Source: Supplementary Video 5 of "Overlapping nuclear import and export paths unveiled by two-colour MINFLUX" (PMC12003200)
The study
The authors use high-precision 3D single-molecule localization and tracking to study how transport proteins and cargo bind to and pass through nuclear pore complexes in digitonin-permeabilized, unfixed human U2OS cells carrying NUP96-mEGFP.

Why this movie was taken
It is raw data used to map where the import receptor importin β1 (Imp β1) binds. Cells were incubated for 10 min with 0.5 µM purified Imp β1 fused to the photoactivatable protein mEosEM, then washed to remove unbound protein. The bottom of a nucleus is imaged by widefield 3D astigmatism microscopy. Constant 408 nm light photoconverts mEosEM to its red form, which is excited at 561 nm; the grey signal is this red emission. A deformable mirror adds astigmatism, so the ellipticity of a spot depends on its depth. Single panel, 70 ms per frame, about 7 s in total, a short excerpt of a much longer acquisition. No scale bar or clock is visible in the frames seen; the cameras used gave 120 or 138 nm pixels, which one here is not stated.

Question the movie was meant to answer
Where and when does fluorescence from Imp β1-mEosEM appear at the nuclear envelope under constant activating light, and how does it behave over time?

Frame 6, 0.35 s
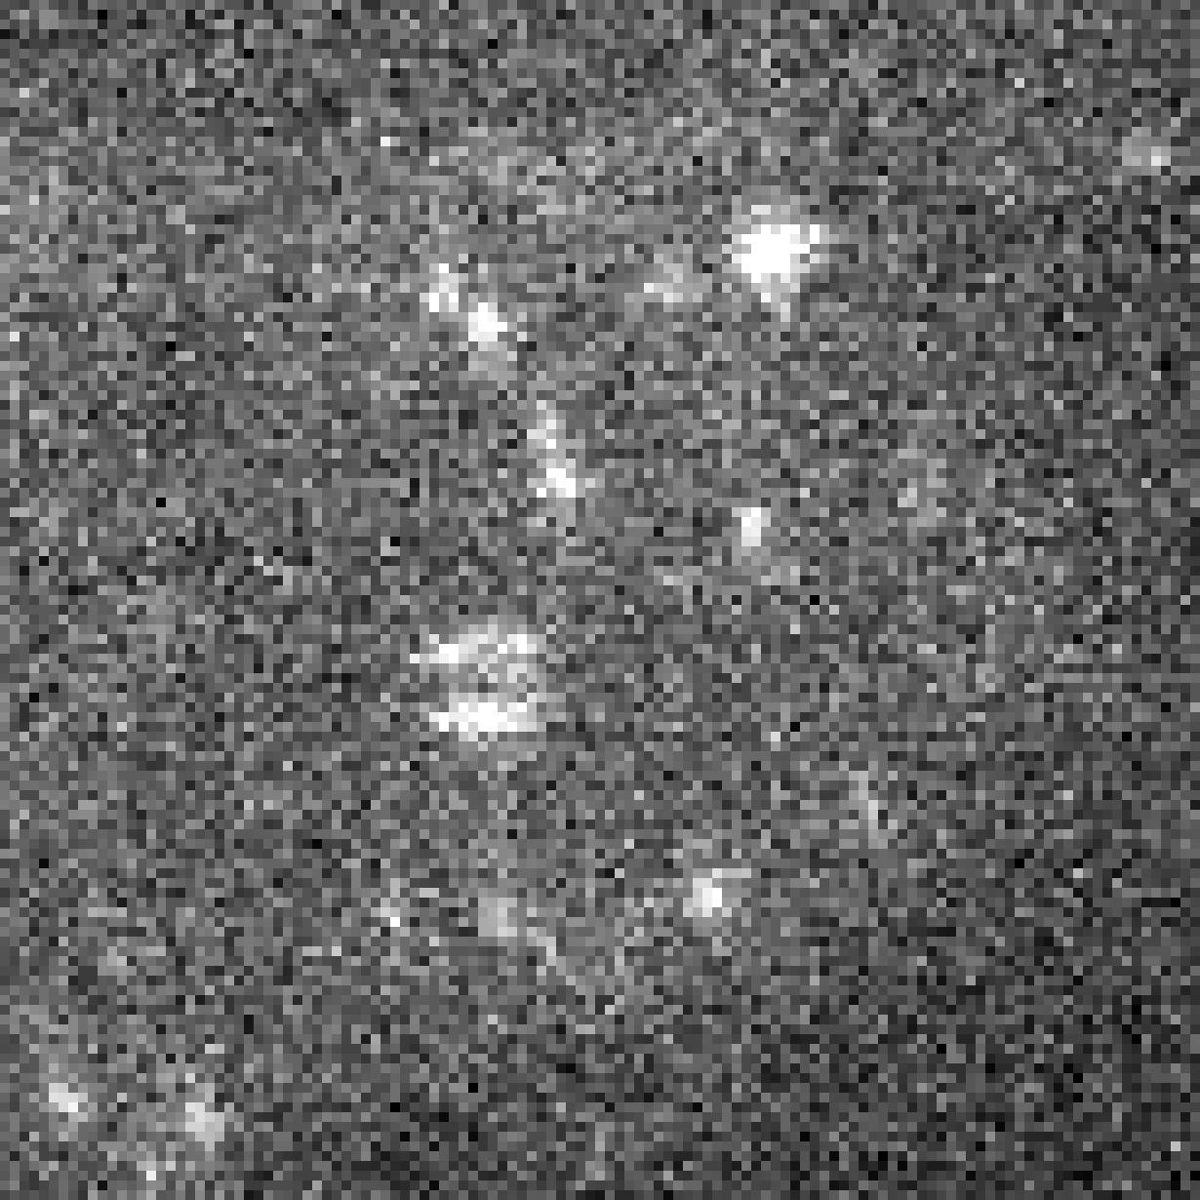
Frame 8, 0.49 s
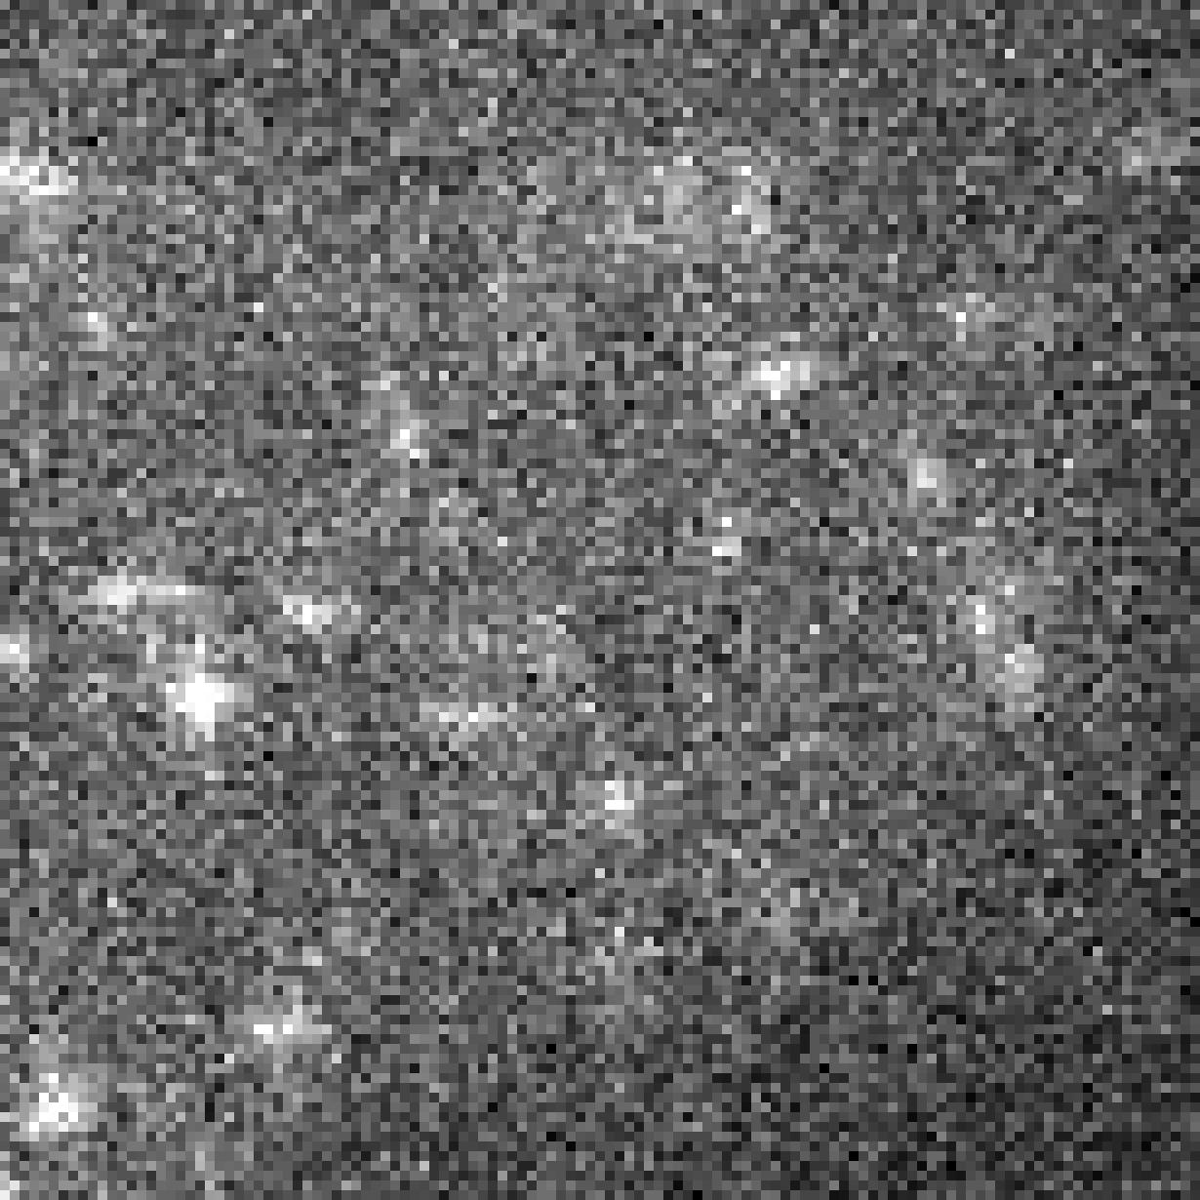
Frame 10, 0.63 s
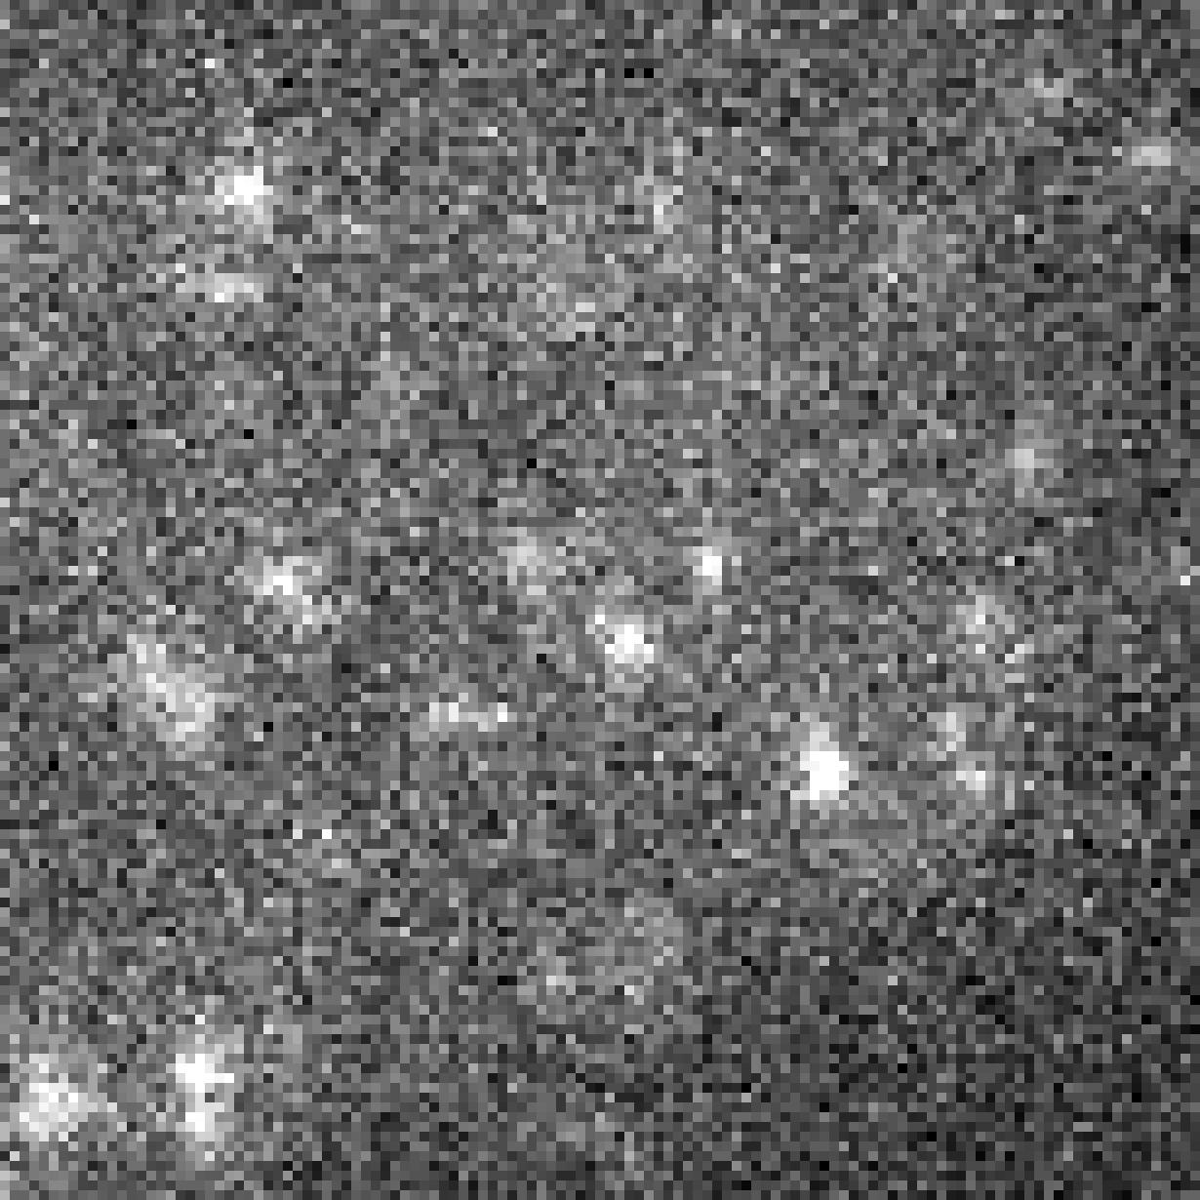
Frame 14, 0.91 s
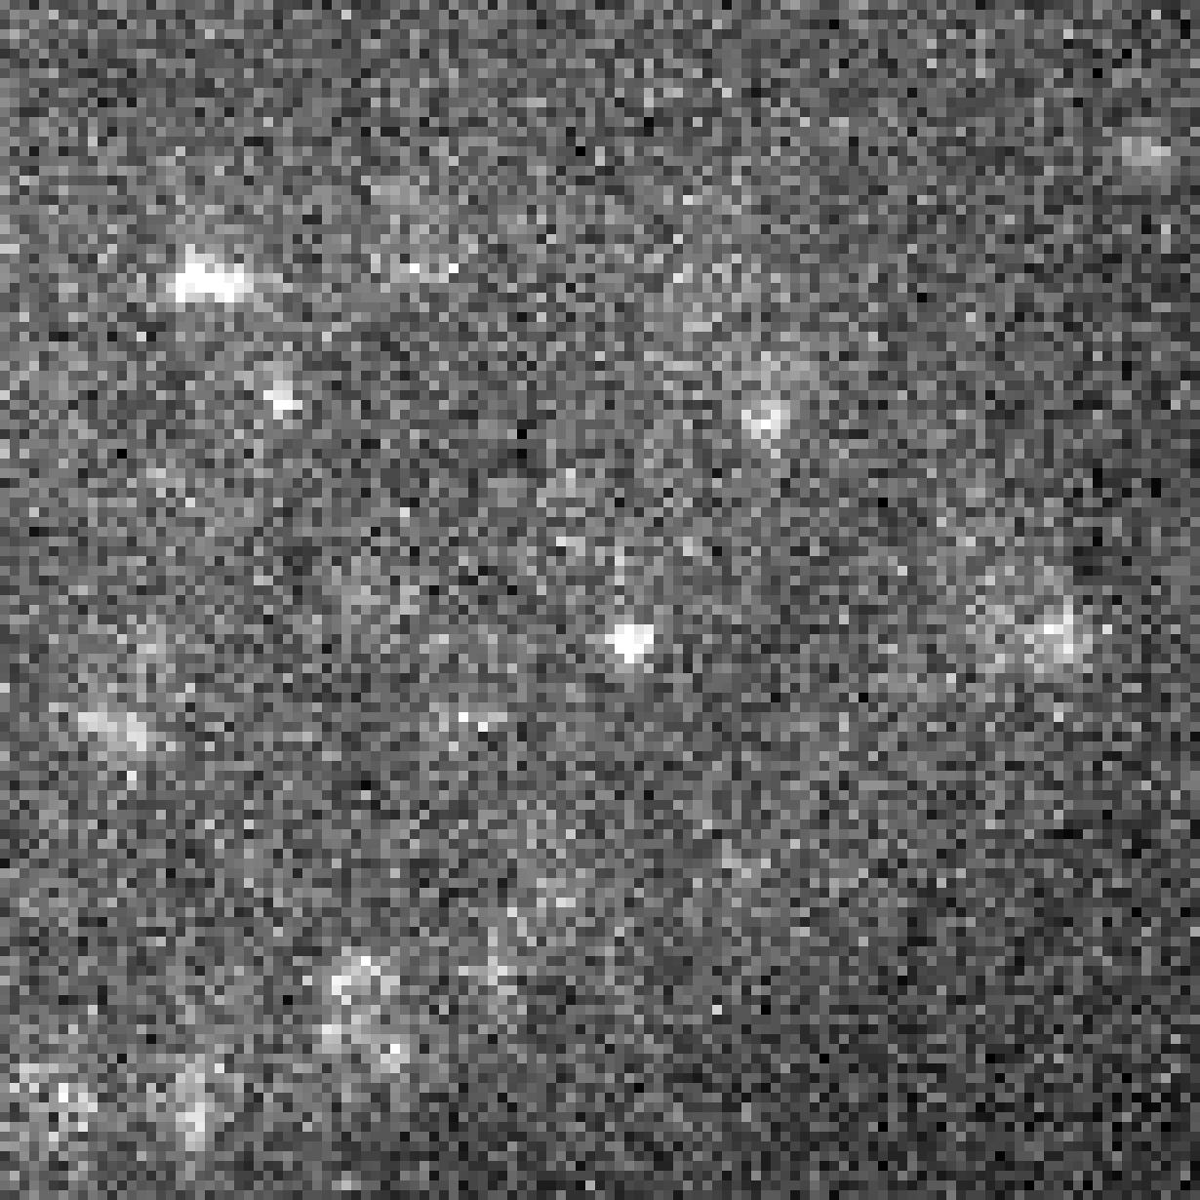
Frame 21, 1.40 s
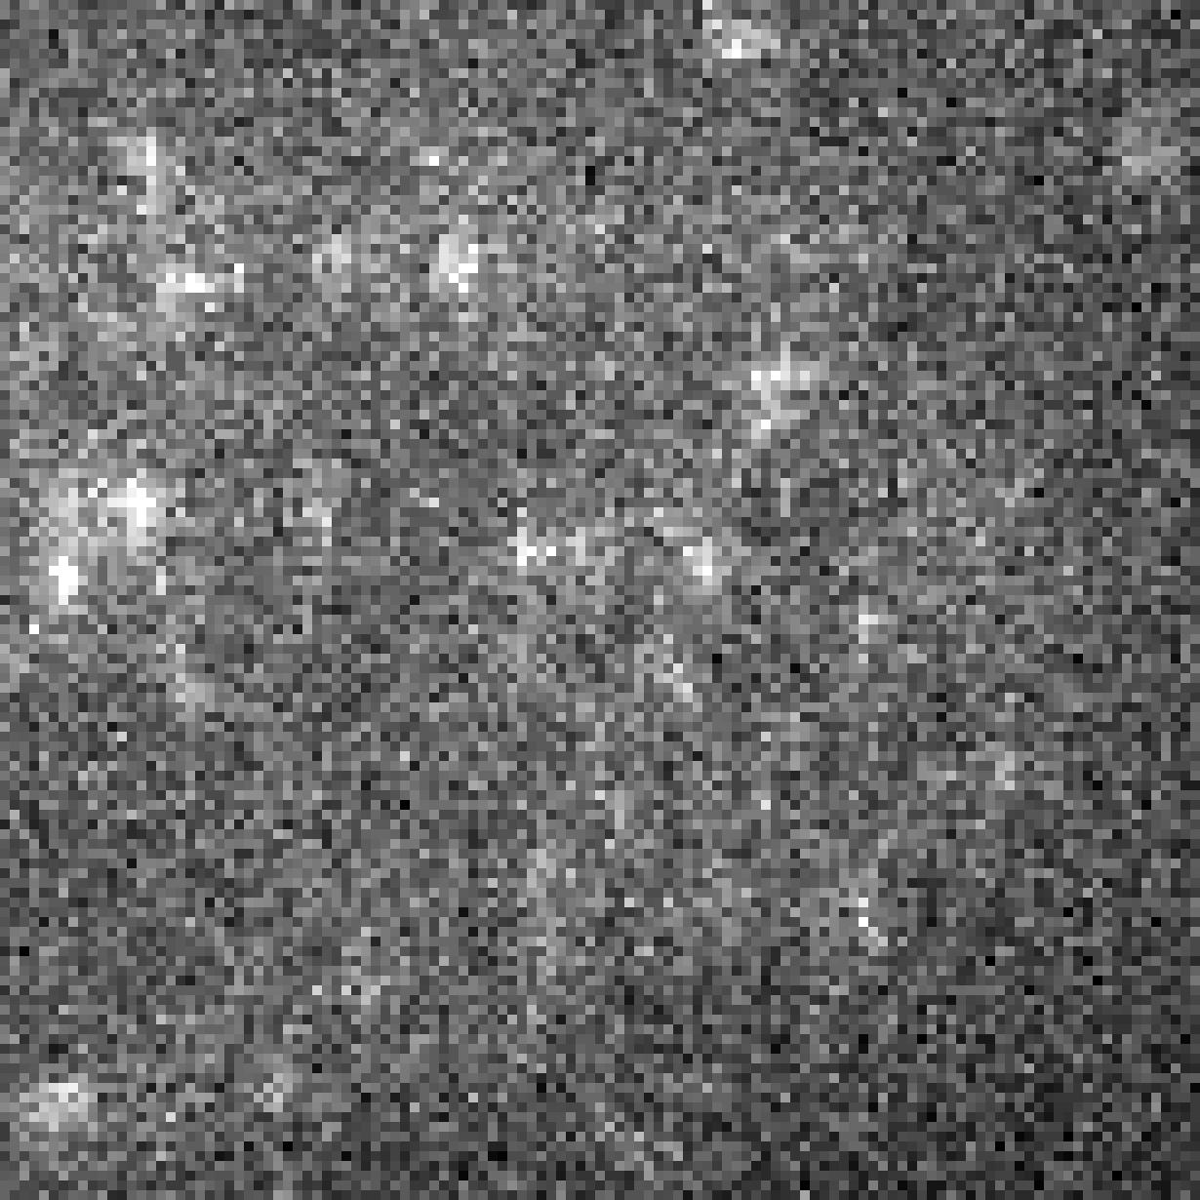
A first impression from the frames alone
Neighbouring sites on one oblique line often light in the same frame. Seen: two or more spots lie end to end along the same oblique direction at 0.35, 0.98, 2.80, 2.94, 5.74, 6.16 and 6.72 s, with less distinct elongation at 6.58 s. The summary noted the line but not that neighbours on it often shine together. From 5.60 to 5.81 s light passes from an upper to a lower site, with both lit at 5.74 s. Inference: importin-rich pores along a fold or groove would give both line and pairs by chance at high local density. A lens aberration or fixed-orientation emitter could also make a double shape, and motion along the line is not excluded, though coexistence at 5.74 s disfavours it there. Correlated lighting beyond density would be unexpected.

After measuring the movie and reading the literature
Paired flashes along a line are chance
In one short movie of one nucleus, importin flashes gather along a narrow 5-micrometre line, but neighbouring spots on it light together about as often as independent blinking predicts.

The movie shows importin beta 1 on the underside of one nucleus, each molecule visible only while its mEosEM tag is red and bright. The first reader saw spots on one oblique line lighting in pairs. In four of the seven frames listed, two or more spots do lie on one line; in the other three a partner sits 2.6-3.5 pixels off it. The feature is better called a strip.

The strip is real in this excerpt. It holds 46 of 685 emission events; random placements average 14.5 and never exceed 39. Both halves of the movie show it. It was chosen by eye from the same data, which flatters those odds. The light comes from about seven positions that relight several times.

The interesting claim would be that neighbours light together beyond chance. Shifting each site's record in time predicts two or more lit sites in 31 of 101 frames; 29 were seen. Neighbours shone together in 17 frames against 14.3. Wider strips agree. Fitted intensities did lean upward, p = 0.02-0.09. The lean came mainly from one pair with another emitter between its members and went when that pair was left out, a choice made after seeing the data. Coupling of one event in five would be caught 79% of the time, one in ten only 38%.

Optics contribute a little. The average bright spot has a faint oblique tail in the line direction, 8% of peak at 6 pixels, but no second peak, whereas the two spots in frame 83 are nearly equal. Also, 79 of 112 lit site-frames have no lit neighbour. Motion is suggested by frames 81-85, but two sites are lit together in frames 82 and 83, and handovers match chance. A single hop is not excluded.

The source paper labels the movie as stochastic emission, and Extended Data Fig. 9c maps its localizations. My hand-digitised registration fits best unrotated and unflipped and returns a 121 nm pixel against the stated 120 nm, so it is very probably the same nucleus. There the strip looks like one loose string of clusters among many. The authors assign such clusters to pores; they do not discuss lines or pairs in the passages read.

So the finding is ordinary: importin sites are locally dense, and independently blinking tags overlap in time. Repeated blinking is documented for the related mEOS3.2. The reader's 'by chance at high local density' is supported for this one strip. The fold is untested: U2OS nuclei can wrinkle, but the strip's height was not measured.

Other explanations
1. One emitter seen as two spots (aberration, fixed dipole). FOR: the average of 389 off-line bright detections has a weak oblique tail in the line direction: 12% and 8% of peak at -5 and -6 px, vs 3% and 1% in the mirror direction. This can lengthen spots and adds some false alignment. AGAINST: the tail falls steadily with no second peak at 5-8 px, while fitted doublets are near equal (155 and 145, frame 83); 79 of 112 lit site-frames have no lit neighbour. The emitter at (64,65) falls to 27 of 159 at -7 px, then rises to 66 at -9 px, where a neighbouring site lies. As main cause about 3%. The stacked horizontal stripes in frames 6-7 were not explained.
2. One importin hopping along the line. FOR: frames 81-85 step through (49,32), (54.5,37.5), (55.3,43.4). AGAINST: two sites are lit in both frames 82 and 83 (172 and 103; 155 and 145), more light than a mid-frame hop should give; handovers at chance; the authors describe this cargo as tightly bound. About 3% in general; a single hop is not excluded.
3. Truly coupled emission. FOR: the lean in fitted traces. AGAINST: detections and wider strips at chance, sites about 0.7 um apart. About 4%.
4. A line seen by selection. AGAINST: above all 2327 random placements; FOR: chosen by eye, and in three of seven listed frames a partner is off the line. About 5%.
5. Camera or compression pattern. FOR: off-line y positions show a weak component at the line's 5.5 px spacing (R = 0.08, expected 0.04) and stronger ones at 6.75 px (0.14). AGAINST: far weaker than on the line (0.60). Under 3% for pairs.

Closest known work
Nearest: PMC12003200 (opened; source). Same acquisition, emission called stochastic, clustered sites plotted. It gives no pair statistics and names no line; what is left as new is only this negative pair test on 101 frames.
PMC7536177 (opened, passages): single mEOS3.2 molecules blink repeatedly over seconds and give apparent clustering. Same: relighting at one place without coupling. Differs: purified mEOS3.2 on lipid bilayers, not mEosEM on pores.
PMC13650492 (opened, passages): nuclear wrinkles, inward folds of the envelope, form in U2OS and other cells after actin disruption or trypsin. Same: folds are possible in this line. Differs: different treatment; the passages read do not concern pores or importin.
PMC9243388 and PMC3520911 (title and opening only): nuclear folds review; photoblinking and overcounting in PALM.

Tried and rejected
Coupled lighting: at chance for detections and wider strips; lean in fitted traces traced to sites 3-4, which have an extra emitter at about (54.5,38) between them. Handover: at chance. Double-spot optics: a real oblique tail exists but is weak and has no second peak. Even spacing: marginal. First registration refinement gave no output and was rewritten as a check. Depth was not reconstructed, as no bead calibration is supplied.

